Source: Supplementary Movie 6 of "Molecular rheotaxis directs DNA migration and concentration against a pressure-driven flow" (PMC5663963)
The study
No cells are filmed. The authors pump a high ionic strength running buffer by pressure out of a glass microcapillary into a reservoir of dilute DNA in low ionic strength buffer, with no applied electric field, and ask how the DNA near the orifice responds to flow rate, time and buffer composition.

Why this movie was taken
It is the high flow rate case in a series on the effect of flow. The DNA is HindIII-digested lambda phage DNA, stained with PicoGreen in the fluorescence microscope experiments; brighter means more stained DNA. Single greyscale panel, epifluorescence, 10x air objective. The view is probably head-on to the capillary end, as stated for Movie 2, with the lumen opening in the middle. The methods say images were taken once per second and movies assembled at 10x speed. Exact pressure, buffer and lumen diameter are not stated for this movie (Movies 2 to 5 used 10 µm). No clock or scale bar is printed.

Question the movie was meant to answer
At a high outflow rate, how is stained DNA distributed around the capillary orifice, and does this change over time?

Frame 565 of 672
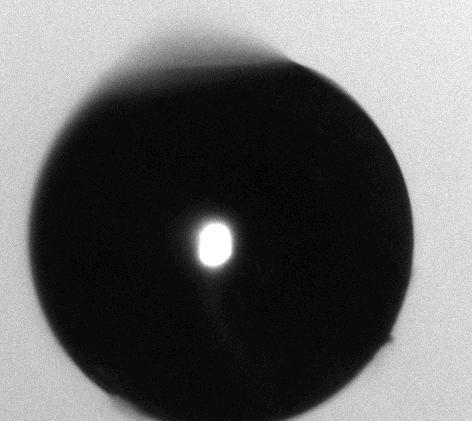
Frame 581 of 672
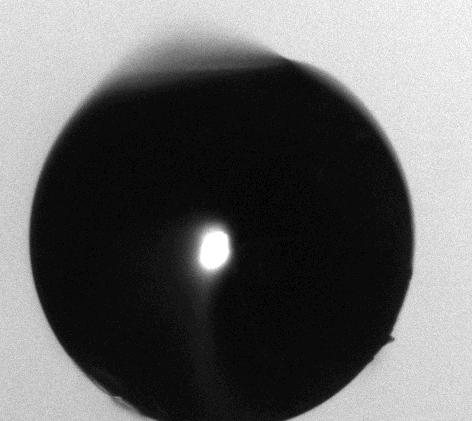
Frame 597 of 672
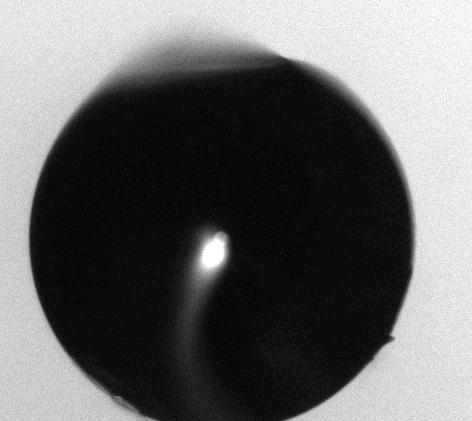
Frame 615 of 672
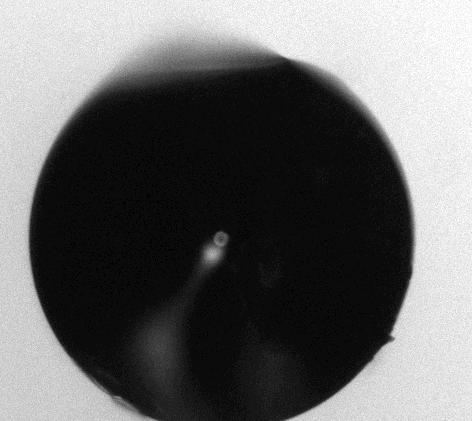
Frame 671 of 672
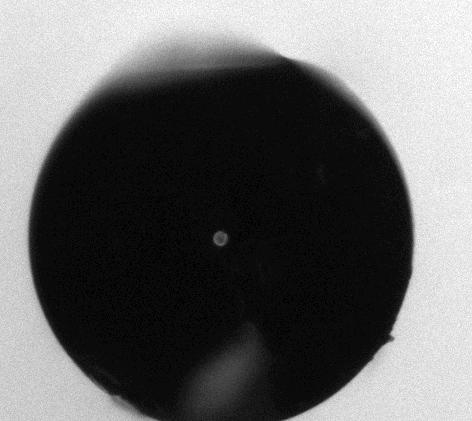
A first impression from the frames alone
A second DNA accumulation forms away from the mouth while the first trap is dying. Frames show a dim glow at 597, separate from the main stream, become a bright cone by 651 to 671 after the mouth has emptied. It has a sharp inner tip and a diffuse outer body, and gains signal without any visible link to the mouth. The single-balance-point picture does not explain two simultaneous sites. Inference: reservoir DNA moving up the salt gradient stalls where outflow is slower, as an incomplete arc of the ring seen in faster movies, or released DNA is recirculated. It appears in the region the stream crossed a minute or more earlier, which may matter.

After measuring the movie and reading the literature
DNA gathers off-mouth as first trap empties
In one movie, while a blob of DNA held at the mouth of a salt-water outflow is being swept away, a separate patch of DNA appears to one side and keeps brightening after the mouth is empty; it may be an incomplete form of the DNA ring the authors already describe at high flow, but the cause was not tested.

What could not be tested comes first: one colour, one focal plane, no logged pressure and an early end to the film leave the source of the DNA, the height of the patch and the cause of the event open. The event was seen once, in 1 of 6 movies; the other 5 show no bolus leaving.

What is seen: a bright DNA bolus sits at the capillary mouth for most of Movie 6, then leaves as a stream. From frames 589-593 a glow enters from the lower-right rim and its inner edge moves toward the mouth, from 156 to about 71 pixels. At frame 605 a background-level gap separates it from the stream. The mouth is empty by about frame 629, yet an unthresholded sum over the lower face doubles between 639 and 671 while a control sector does not rise. A global focus shift and a 5-7 % brightening of the reservoir cannot make such a local patch.

Some measurements go against a steadily growing trap. Before frame 629 two fixed-area sums are level, although stream DNA contaminates one. After 641 the tip and the peak move outward again, and growth slows.

The first reader's interpretation is partly supported. Off-mouth trapping is not a surprise here: Movie 4 forms a ring and Movie 5 forms one-sided lobes, then an arc, then a ring, against none without flow in Movie 2. The paper describes this doughnut and simulates it in slower streamlines. An incomplete doughnut is therefore the simplest inference, about 55 % likely. But the patch peaks at 112-135 pixels, beyond the largest radius measured in Movie 5 (81), and it never closes.

Rivals remain. Recaptured DNA from the first bolus is possible in amount. A plume drifting back out of focus would fit the late outward drift, though not a tip that stays at 71-85 pixels while brightness rises. The tip lies on a faint surface line visible earlier, and stream and patch turn in the same sense; either could set the side, untested.

The nearest paper opened is the source, which says only that the bolus in this movie was 'dislodged'. Fig. 2, Fig. 4 and Supplementary Figs 1, 4 and 5 were viewed; Figs 1, 3 and 5-8 were judged by caption. No figure viewed shows the second site. PMC7214416 shares the force balance only. What is left as new is one example of off-mouth accumulation beginning as the mouth trap drains.

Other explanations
1. Recaptured DNA from the first bolus (a question of source, compatible with the best explanation): about 35-40 %. For: onset is about 20 frames after the large release; visible released material (segmented maximum about 341,000, saturated) exceeds the patch (171,000). Against: the stream lies at 107-124 deg, the patch starts at about 40-70 deg with a background-level gap.
2. Out-of-focus plume drifting back, with no trap: about 25 %. For: epifluorescence sums depth; the late body slides toward the stream's exit side and recedes (112 to 135 px), and growth slows. Against: the tip stays at 71-85 px for about 35 frames while peak and total rise.
3. Holding by a surface scratch or debris line: about 10 % as sole cause. For: tip and first angle lie on a pre-existing line; another surface patch near (270, 277) glowed at 605-617 and faded. Against: the body turns 10-15 deg off the line and is far broader.
4. Illumination, focus or display artefact: below 3 % (control sector).
5. Pressure changed near the end: cannot be tested or excluded; it would make loss and off-axis trapping one ordinary response to flow.

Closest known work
Nearest, opened: PMC5663963 (source). Same system; it reports both off-axis doughnut trapping and dislodgement. Left as new: one instance of an off-mouth patch growing as the mouth trap drains, in the same run.
PMC7214416 (passages opened): particles trapped where salt-gradient migration balances opposing fluid flow, in confined nanochannels; same balance idea, no second site reported in the passages read.
PMC10416570 (not opened, abstract): two symmetric accumulation stripes in a salt-gradient channel, set by channel symmetry.
PMC9686125 (not opened, abstract): reversible accumulation in microgrooves by salt gradients; different geometry.

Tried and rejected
Compaction as the only source of late growth: rejected for frames 639-671 by an unthresholded lower half-face sum; not rejected for 599-629. Bleed-over from the stream: rejected by the gap at 90 deg. Illumination: control sector does not rise. Focus change: present but global. Mass balance against the first bolus: unusable, the mouth is saturated and the stream leaves the view. A numerical correlation of the surface line between early and late frames came out at -0.14, against persistence; bolus and stream dominate the window, so the line rests on pictures and on the constant 70-71 deg angular peak. The claim that two sites defy the authors' picture: rejected, their ring is already off-axis.

